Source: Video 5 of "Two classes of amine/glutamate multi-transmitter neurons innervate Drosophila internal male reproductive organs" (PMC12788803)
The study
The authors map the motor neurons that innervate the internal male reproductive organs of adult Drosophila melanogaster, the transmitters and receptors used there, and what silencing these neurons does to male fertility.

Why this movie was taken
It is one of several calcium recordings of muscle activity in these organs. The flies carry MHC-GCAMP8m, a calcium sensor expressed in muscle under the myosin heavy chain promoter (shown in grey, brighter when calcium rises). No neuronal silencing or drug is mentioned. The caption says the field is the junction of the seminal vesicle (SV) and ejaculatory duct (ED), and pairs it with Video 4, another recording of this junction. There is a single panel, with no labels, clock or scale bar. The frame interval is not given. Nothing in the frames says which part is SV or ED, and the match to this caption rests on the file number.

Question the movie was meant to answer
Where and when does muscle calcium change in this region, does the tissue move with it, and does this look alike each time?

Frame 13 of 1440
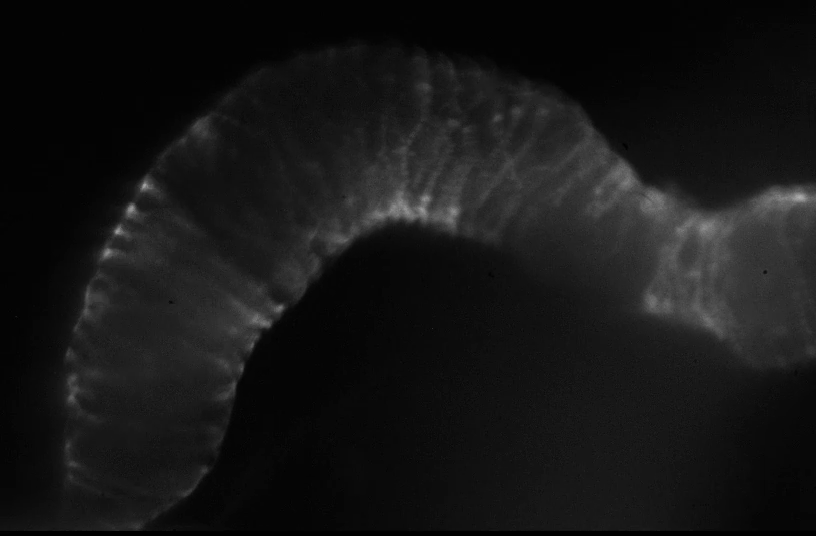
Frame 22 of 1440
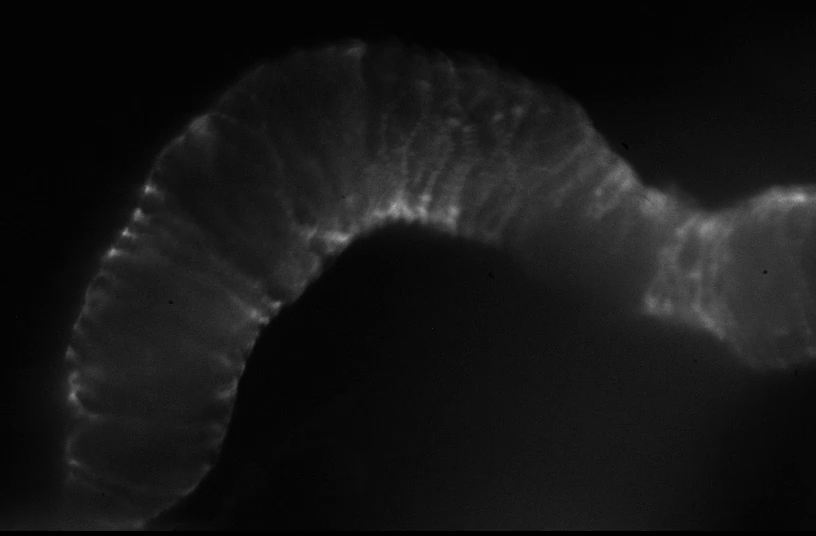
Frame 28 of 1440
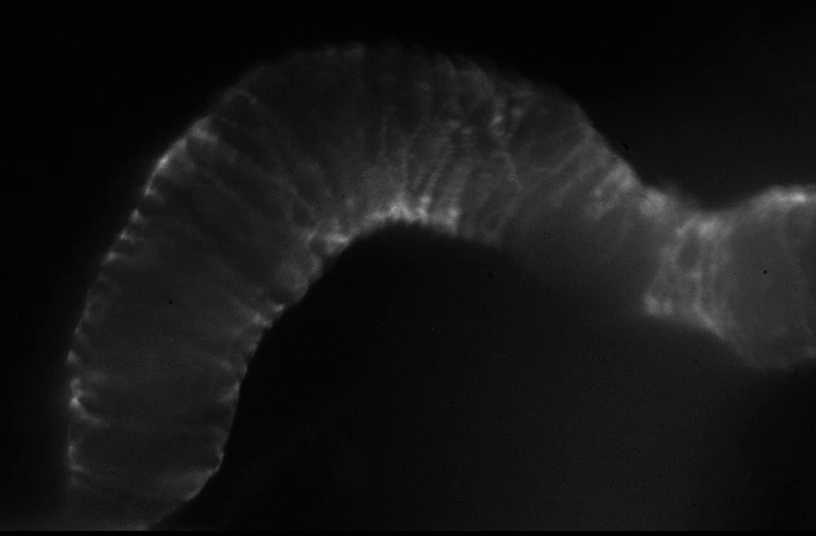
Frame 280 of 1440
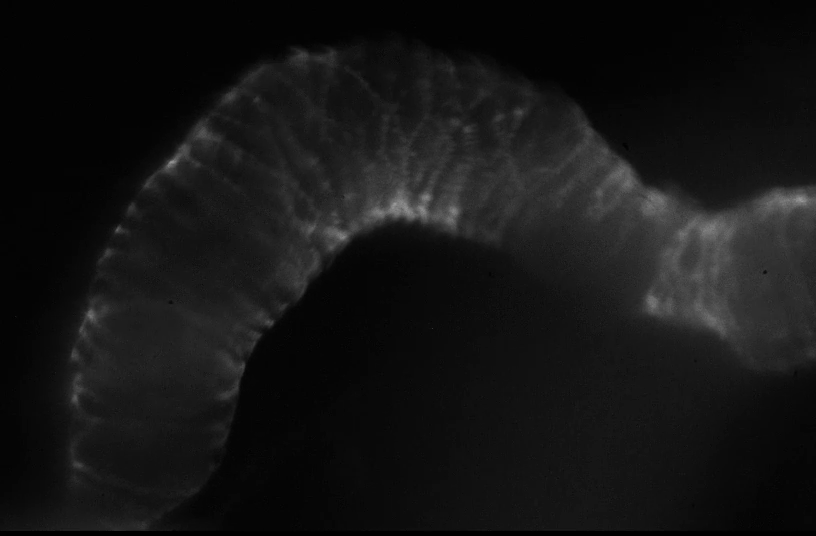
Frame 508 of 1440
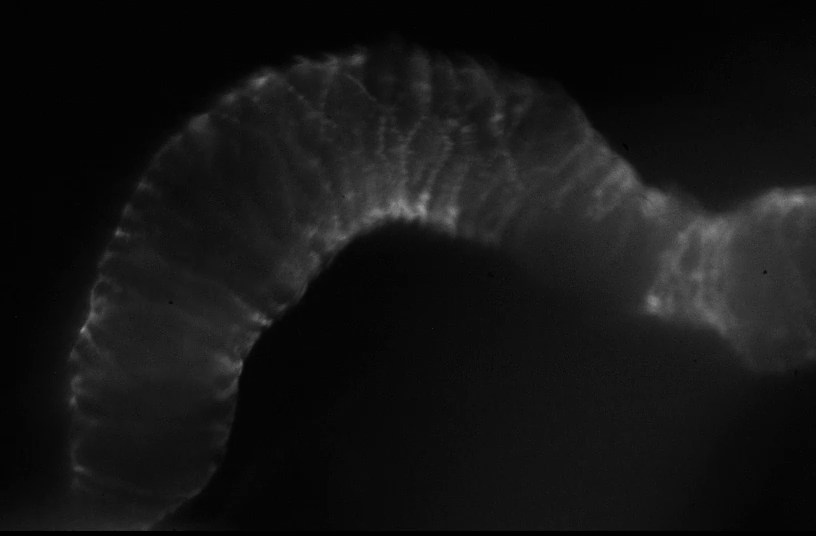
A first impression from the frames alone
A recurring sharp border divides the muscle coat into activation territories. Active and dark muscle meet at what looks like the same line across the tube at frames 13, 165 and 1027, and the block at 1219 ends there too. The neighbouring stretch can fire on its own side (frames 28, 280, 904 and 979). A border kept for over a thousand frames suggests a fixed anatomical or electrical division, such as a motor-branch territory or a line of weak coupling, in a coat that looks continuous. The cause is inference.

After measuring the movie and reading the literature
Fly sperm-sac muscle fires in partly separate stretches
In one recording that looks like the sperm-storing seminal vesicle of a male fly, two neighbouring stretches of ring muscle fire mostly separately across a zone that stays in place, but 11 of 33 events touching that zone cross it and it is not the only preferred edge.

The movie shows a bent tube with ring-like muscle, by shape and caption probably the seminal vesicle near its junction; the frames do not prove it.

The evidence against comes first. The finding says one sharp border divides the coat. I counted 33 events touching that line: 11 crossed it. Corrected for having looked at all positions, event edges do not single it out (p=0.77 for edges minus crossings, p=0.99 for crossings). The two sides also do not meet on one line. Far-limb events mostly end at s166-181 and bend events mostly start at s184-197, so there is a zone about 20 px wide. The bend side of it is gradual. Other preferred edges recur, and late in the movie some give deeper short-gap dips. Stains for cell edges, innexins and terminals, a drug test and a second organ are all missing.

What remains is a separation in timing. With band size and spacing held equal, correlation between neighbouring bands is lowest at s178-181 out of 75 positions (0.17 against a median of 0.67). The minimum stays close by in each half, s184 and s172, although the contrast is weaker in the second half. Wider bands give the same result, -0.09 at s187 over the whole movie. All four frames the first reader named as showing the far-limb edge show it, one weakly. Fourteen far-limb events over nearly 1200 frames end there, within a window I chose. Muscle just across it can be lit while the near far limb is dark, but at frames 280 and 979 a distant far-limb patch was active too.

Simple artefacts are unlikely: the zone survives registration, baseline changes gradually there, and either neighbour lights without the other. Fibres right beside the zone still fire together above chance (0.52 against 0.38), so it is leaky.

The cause is untested. Weaker coupling between groups of muscle units is my best guess, at 55%. Separate starting sites with limited spread, needing no special border, are a serious rival because the edge counts are not unusual. Motor branches are not excluded.

Video 4 also has stable edges (not motion-corrected), but 0 of 3 other movies could test this zone. The paper calls vesicle contractions seemingly random and says initiation varies. It reports receptor boundaries in the vesicle before fusion; a link to this zone is only a suggestion. Independent rhythms of neighbouring visceral organs are known in the fly female tract. New here is a stationary, leaky zone of low correlation within one coat, in one organ.

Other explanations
(a) Two or more independent starting sites with limited spread, no special border, about 22%. For: scan-corrected edge counts are not unusual (p=0.77), and a zone 15 units wide rather than one line. Against: stopping positions are similar over most of the movie, in strong and weak events.
(b) Motor-branch territory, about 12%. Terminals run along the SV in the panels viewed and no gap was obvious by eye; the authors call the spontaneous waves neuron-independent. Not tested here; terminals in this preparation may or may not be active.
(c) Optical, fold or focus effect, about 7%. Baseline falls gradually from 26 to 20 over s140-180, with no sharp step at s177; muscle near the line on either side can be lit while the other is dark.
(d) Motion artefact, about 4%. The low-correlation zone survives registration and uses interior means.

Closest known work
Nearest opened: PMC1526757, Drosophila female tract: circular muscle, myogenic rhythms, independent oscillators in different organs, and gut regions with independent rhythms (cited there). Same: neighbouring visceral muscle regions active independently. Left as new: a stationary low-correlation zone inside one apparently continuous coat of the male tract, in one organ. 
PMC12788803 (source, opened): same movie, varying initiation, random SV contractions; no border described in passages read. 
PMC10146185 (opened): Rhodnius male tract contracts spontaneously; no within-organ domains in passages read. 
PMC4725342 (opened): muscle types of the fly male tract; no activity recordings in passages read. 
PMC6169741 (abstract opening only): gap junctions carry calcium waves in rat arteries; general mechanism.

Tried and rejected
Scan-corrected test of event edges at s178: failed (edge-minus-crossing p=0.77, crossing p=0.99). Claim of one unique sharp border: rejected. Block-to-block onset coincidence 0.53 vs 0.42 by chance, p=0.08: a weak link between blocks can be neither shown nor excluded. Delayed link (bend 39 frames after far limb, r 0.17): max-over-lag p=0.34. NMF units: fragmented, not used (first attempt errored). Video 6 straightening: dominated by movement. Zero-lag anticorrelation was not tested and is not claimed.

